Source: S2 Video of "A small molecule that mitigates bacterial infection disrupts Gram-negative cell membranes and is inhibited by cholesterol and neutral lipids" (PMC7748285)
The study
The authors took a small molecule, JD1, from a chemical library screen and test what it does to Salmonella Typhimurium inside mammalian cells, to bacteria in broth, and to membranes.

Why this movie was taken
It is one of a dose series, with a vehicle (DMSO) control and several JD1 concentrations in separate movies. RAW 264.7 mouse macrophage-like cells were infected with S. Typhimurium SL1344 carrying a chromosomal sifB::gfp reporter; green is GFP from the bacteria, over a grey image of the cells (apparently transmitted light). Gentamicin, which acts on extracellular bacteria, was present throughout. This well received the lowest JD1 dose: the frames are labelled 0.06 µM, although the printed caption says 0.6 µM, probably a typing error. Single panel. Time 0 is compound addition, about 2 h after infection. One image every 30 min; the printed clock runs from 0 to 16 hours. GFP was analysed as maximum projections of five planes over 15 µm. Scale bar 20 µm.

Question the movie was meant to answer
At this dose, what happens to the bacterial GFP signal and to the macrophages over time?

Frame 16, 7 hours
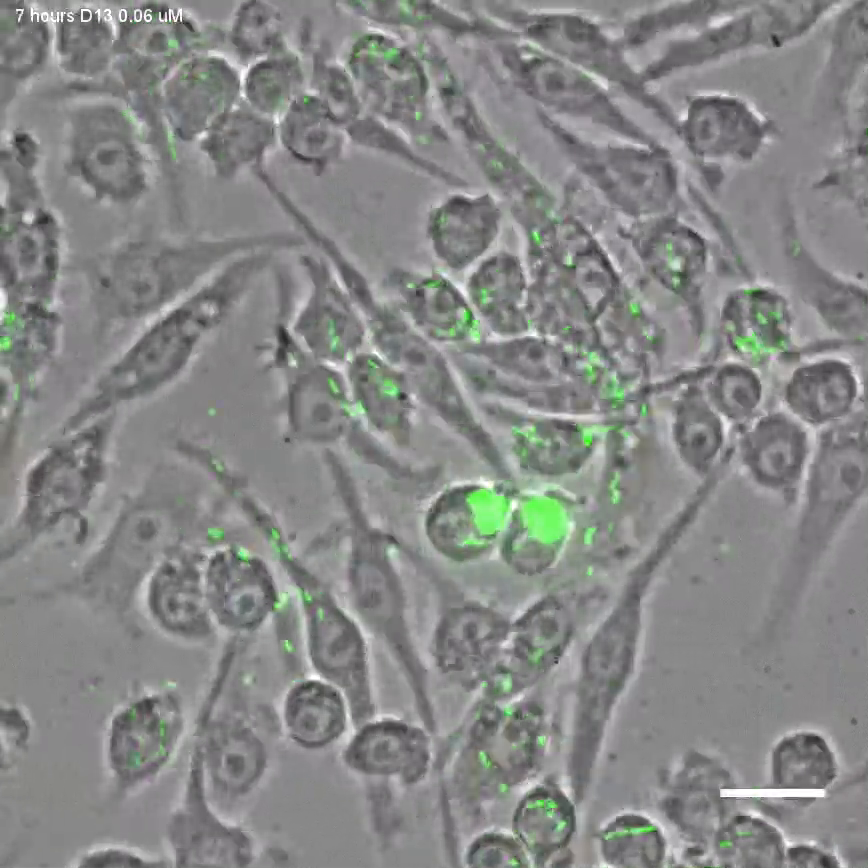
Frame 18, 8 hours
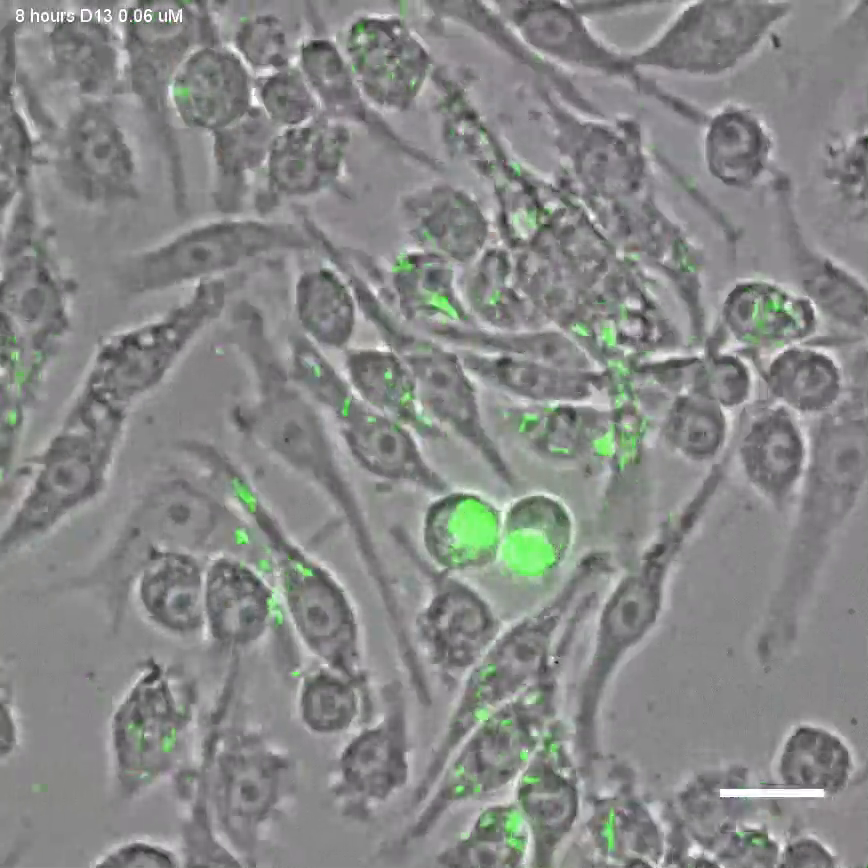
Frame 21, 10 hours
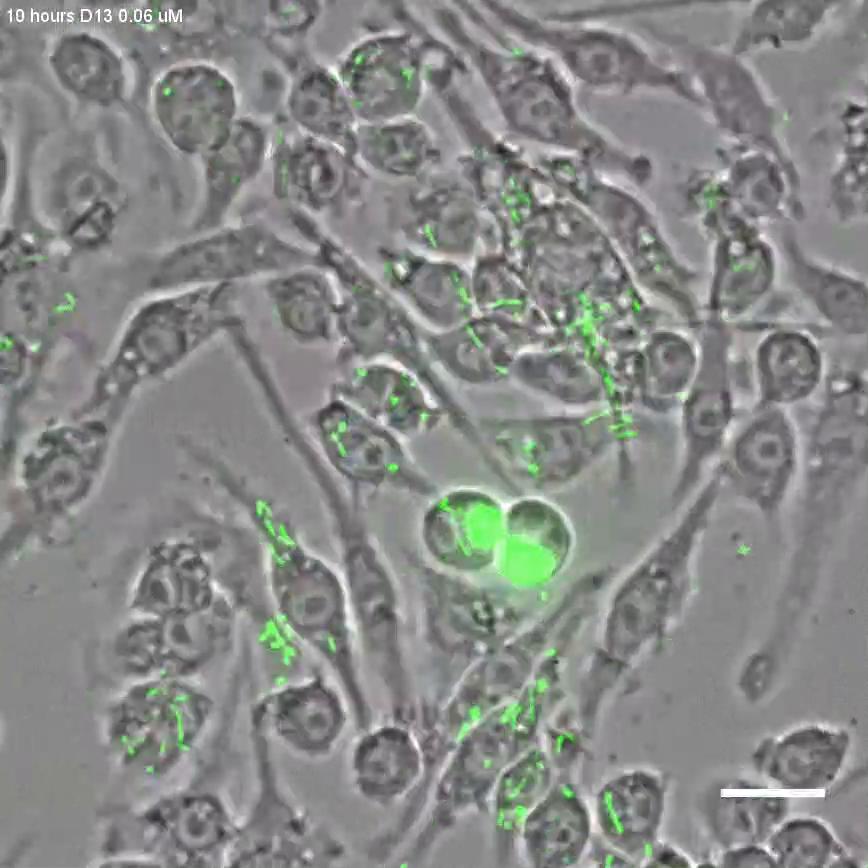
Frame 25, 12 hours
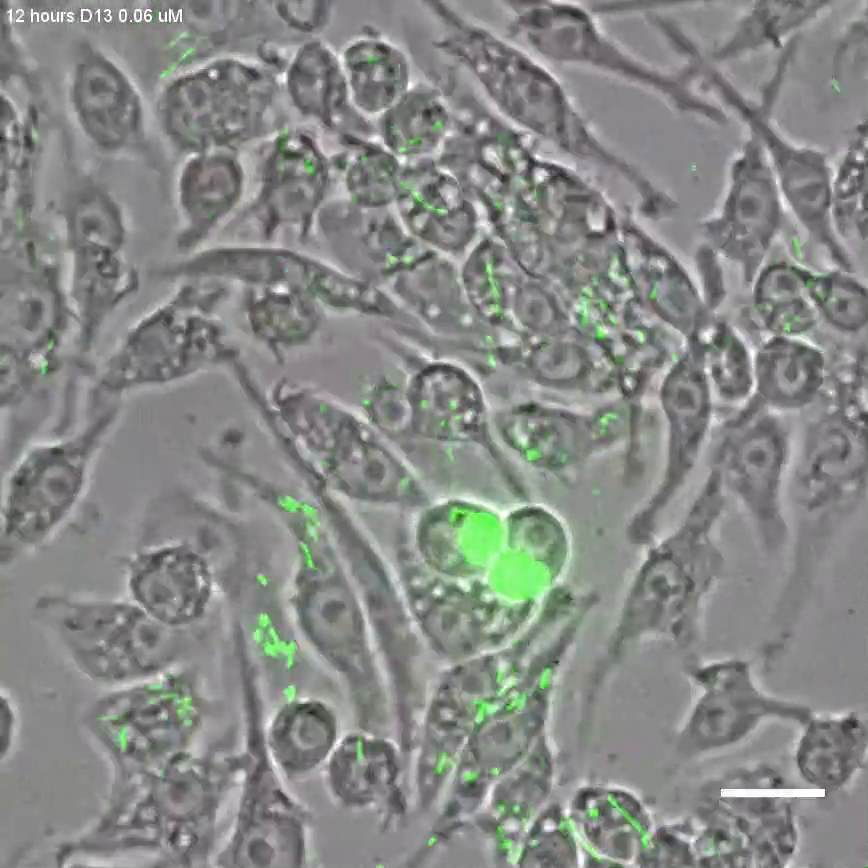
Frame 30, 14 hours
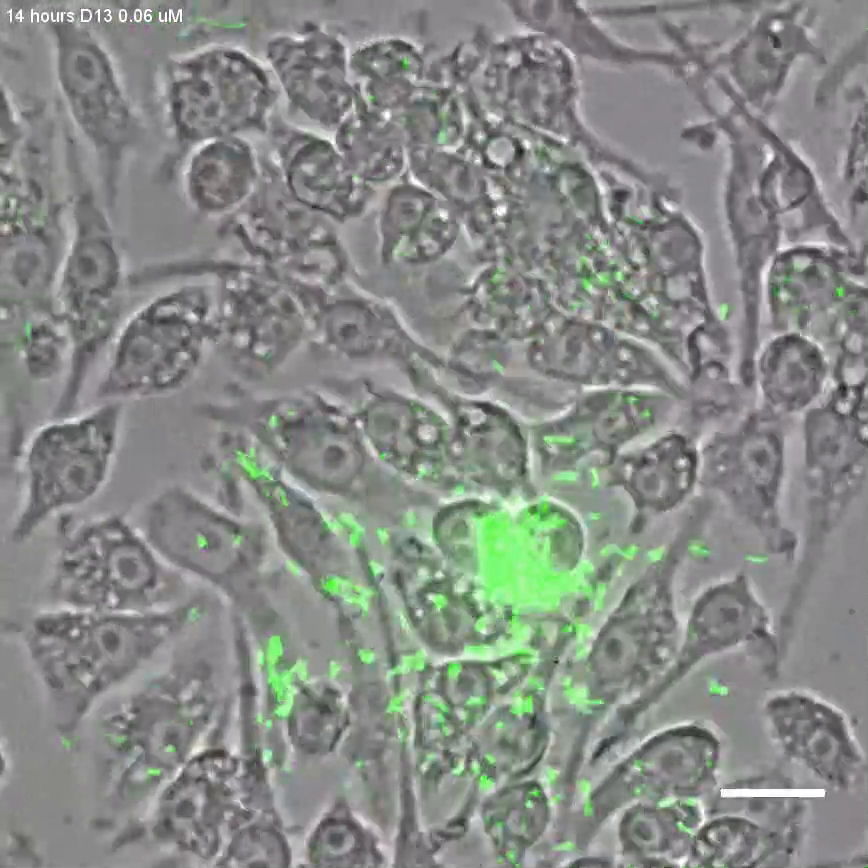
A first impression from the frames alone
Long-held packed bacterial masses fail abruptly, yet the nucleated rounded host bodies keep their outlines. Frames: both masses stay compact from about frame 15 to frame 29, about 7 h. Within one interval (29 to 30) dozens of rods scatter. In frames 31-33 two crisp rounded bodies with internal structure remain beside one smooth elongated mass, which itself becomes jagged in frame 34. Before release the masses already seem to extend past or between the rounded outlines (frames 24-29), so they may sit in a bulging compartment next to the nucleated body. Inference: a local rupture or extrusion of a giant vacuole or bleb would fit better than whole-cell disintegration. An intact corpse is the main alternative. The summary notes similar bursts in the vehicle movie, so JD1 is not required.

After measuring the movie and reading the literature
Packed Salmonella burst out, leaving host-cell outlines behind
Macrophages stuffed with Salmonella held the bacteria in a tight ball for hours, then spilled them within a half-hour interval while the rounded cell outline stayed; this also happens without the drug, and whether the cell left behind is dead was not tested.

What cannot be tested comes first: there is no membrane dye, vacuole marker or z-stack, and images are 30 min apart. Whether the host is dead, and which membrane opens first, stays open.

What is seen is solid. Two adjoining macrophages fill with Salmonella and by about 7 h each holds one compact ball beside its nucleus. Between 14.0 and 14.5 h the right-hand ball comes apart and rods scatter: green in the surrounding ring rises from 2,168 to 7,961 px and small objects from 19 to 48, beyond the six frames before. The left-hand ball opens only in the last frame, about 2 h later. So there are two separate releases. Across this movie and DMSO I examined six releases; a rounded outline clearly remains in four, one is doubtful and one hidden.

The right cell looks like a corpse. Its nuclear detail blurs in frames 27-28 and turns mottled in 29, before the spill; afterwards it has a thin, partitioned rim. Its outline falls from 231-282 to 174-188 um2, yet remains larger than its former nucleated part, as if emptied and not pinched off. But the optical change is modest: the dark fraction goes from 0.43-0.63 to 0.24-0.39, and the mean was already drifting before release.

The left cell points the other way. At frame 34 it keeps a nucleus and its darkness (-14.2, against -14.5 and -10.3 before), and its outline, 154 um2, is close to its former nucleated part. That would fit a lost bulge, but it is one frame, just after opening. In DMSO, one cell still holds much of its mass after the first spill, and another pair never releases. With the two cells here split one to one, I put local lytic death leaving a corpse at about 55% and a host-sparing rupture at about 25%.

JD1 is not required, since DMSO shows it. At 0.56 and 5 uM no packed balls form; at 0.18 uM the one late ball is not released.

The paper plots only total GFP, and the passages read mention neither bursts nor corpses. Pyroptotic macrophages are known to keep their architecture after lysis, and lysis and extrusion are both reported for a yeast (abstract). What is left is a timed Salmonella example of a known kind. A practical inference is that some late GFP in these two fields lies outside cells despite gentamicin.

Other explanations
1. Rupture or extrusion of a giant vacuole or bleb with the host body sealed, about 25%. For: masses bulge past the nucleated contour in frames 21-29; the left cell at frame 34 has nucleus, dark cytoplasm and an outline close to its former nucleated part. Against: right-cell changes; only one frame for the left.
2. Host already dead hours earlier, the mass growing in a corpse that later opens, about 16%. For: cells rounded and nearly immobile for hours. Against: crisp nucleus to frame 26 (right) and 34 (left); gentamicin was present and would be expected to enter an open corpse (inference).
3. Whole-cell disintegration, about 2%: outlines last 2 h in the right cell (frames 30-34).
4. Artefact, about 2%: smooth frame differences; events asynchronous and in two movies.
Separately, JD1 is not required: the event occurs in DMSO. Masses are absent at 0.56 and 5 uM, as reduced bacterial growth would predict; one field per dose was viewed.

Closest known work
Nearest opened: PMC10611922 (passages). Same: lytic macrophage death with plasma-membrane architecture and organelles retained. Differs: protein release, no bacterial mass leaving. Left as new: only the timed sequence of a packed Salmonella mass leaving while the outline stays, in 4 of 6 events.
Opened, passages: PMC11957546, cites vacuolar replication of S. Typhimurium in murine macrophages and reports cytosolic hyper-replication in inflammasome-deficient human macrophages; no burst sequence in passages read. PMC3427505, Salmonella infection of macrophages by video and models; dead cells not analysed in live imaging. PMC6007937, same assay; no burst in passages read.
Abstract only: PMC5319838, M. tuberculosis grows on inside dead macrophages. PMC1988836, Cryptococcus leaves macrophages by lysis or phagosomal extrusion.
The search covered only open titles and abstracts, so absence is weak evidence.

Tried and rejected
A fixed 20-px patch suggested a sharp loss of darkness in the right cell but missed the dark cap after the body moved; the traced outline gives a smaller change, which I use. The trace failed on right-cell frame 28 and left-cell frame 31. Saturation counts were uninformative (overlay clips to one green tone). Simultaneous bursting of both masses rejected: about 2 h apart. The 0.18 uM mass was not released by the end. A stable DMSO pair keeps its masses inside clear outlines to the end, so release is not inevitable within the movie.

